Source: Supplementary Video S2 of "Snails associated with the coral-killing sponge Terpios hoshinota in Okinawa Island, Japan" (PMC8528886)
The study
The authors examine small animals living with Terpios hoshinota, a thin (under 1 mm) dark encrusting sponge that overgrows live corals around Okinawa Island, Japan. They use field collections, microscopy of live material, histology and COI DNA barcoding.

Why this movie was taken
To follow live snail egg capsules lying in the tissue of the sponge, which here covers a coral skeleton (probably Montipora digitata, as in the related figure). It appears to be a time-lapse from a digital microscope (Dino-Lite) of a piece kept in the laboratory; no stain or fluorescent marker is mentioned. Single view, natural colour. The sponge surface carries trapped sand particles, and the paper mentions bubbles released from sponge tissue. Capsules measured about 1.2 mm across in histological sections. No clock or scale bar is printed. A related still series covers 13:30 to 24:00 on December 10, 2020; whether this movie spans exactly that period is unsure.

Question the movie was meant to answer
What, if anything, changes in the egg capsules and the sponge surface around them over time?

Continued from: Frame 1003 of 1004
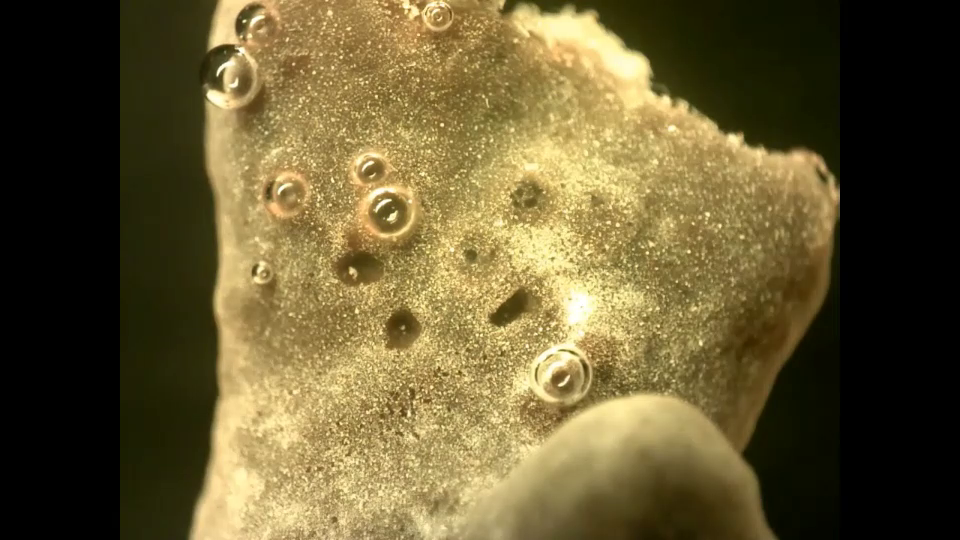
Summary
The sponge houses three snail egg capsules beneath a thin, sand-bearing skin. Times are frame numbers, because no clock is shown. From frame 1 the skin over the capsules is already stretching: grains travel steadily outward from three centres, the mound becomes three domes by about 472, and the crowns are nearly bare by 717, when the skin over them covers roughly four to five times its starting area. Swelling speeds up late. The outermost capsule's free edge moves as far from 601 to 717 as in the 600 frames before, and a clear zone opens around the contents. This fits fluid entering the capsules.

Between 719 and 721 the capsule beside the slit loses most of its contents and shrinks. The outermost narrows by 723 and empties at 725–727. The middle capsule keeps swelling slightly, its mass breaks into clumps from about 763, and it empties at 773–775. Larvae probably left with capsular fluid, but none is seen leaving. Sand then moves back inward over each capsule as it deflates, and the dark windows narrow to 1003. Several bubbles grow during the movie, consistent with symbiont photosynthesis.

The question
The movie answers the question largely. The capsules change clearly: they swell, clear, empty in staggered order and fade into the sponge surface. The surrounding surface changes in two ways. Over the capsules, sand moves out during swelling and turns inward when each one empties, so the skin there mostly seems to follow the capsule beneath. Elsewhere the skin makes small local twitches (near 105, 370, 470, 880 and 970). Outside the capsules, no sponge contraction accompanies emptying. Hatching is the best explanation for the emptying but is inferred, because neither escaping larvae nor a rupturing wall is seen. Another video from the same study shows more than a hundred small bodies swimming on curved paths, as hatched larvae might, but their origin cannot be told from the images. Active sponge retraction and later creeping are not excluded, and complete sealing is not shown.

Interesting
First, the capsules swell at an accelerating rate before emptying and lose girth when they open, the outermost one visibly before its embryos are gone. Fluid uptake may pressurise and open them. I am confident of the swelling, less of its cause. Measuring diameters in isolated capsules at different salinities, with high-speed filming of release, would test this, and would also show whether swelling needs the sponge at all.

Second, neighbouring capsules empty at different times although they share one patch of sponge. Each may follow its own developmental clock, though the first two emptied only about six frames apart, so a shared cue or disturbance by the first remains possible. I am confident of the order but unsure of its control. Staging the embryos and repeating under constant light and in darkness would help.

Third, the sponge's fine pits close when the skin around them twitches: a pit near the side edge just after the twitch near 105, those near the knob around 370, and those near the side edge again around 970. Pits reopened slowly after the first two. In another sponge, local contractions close inlet pores and shed mucus-bound waste (PMC9473484), and pale clumps or haze gathered here around the first and last sites. I am fairly sure of the coincidence, but not that the pits are ostia. Dye tracing and histology could show it.

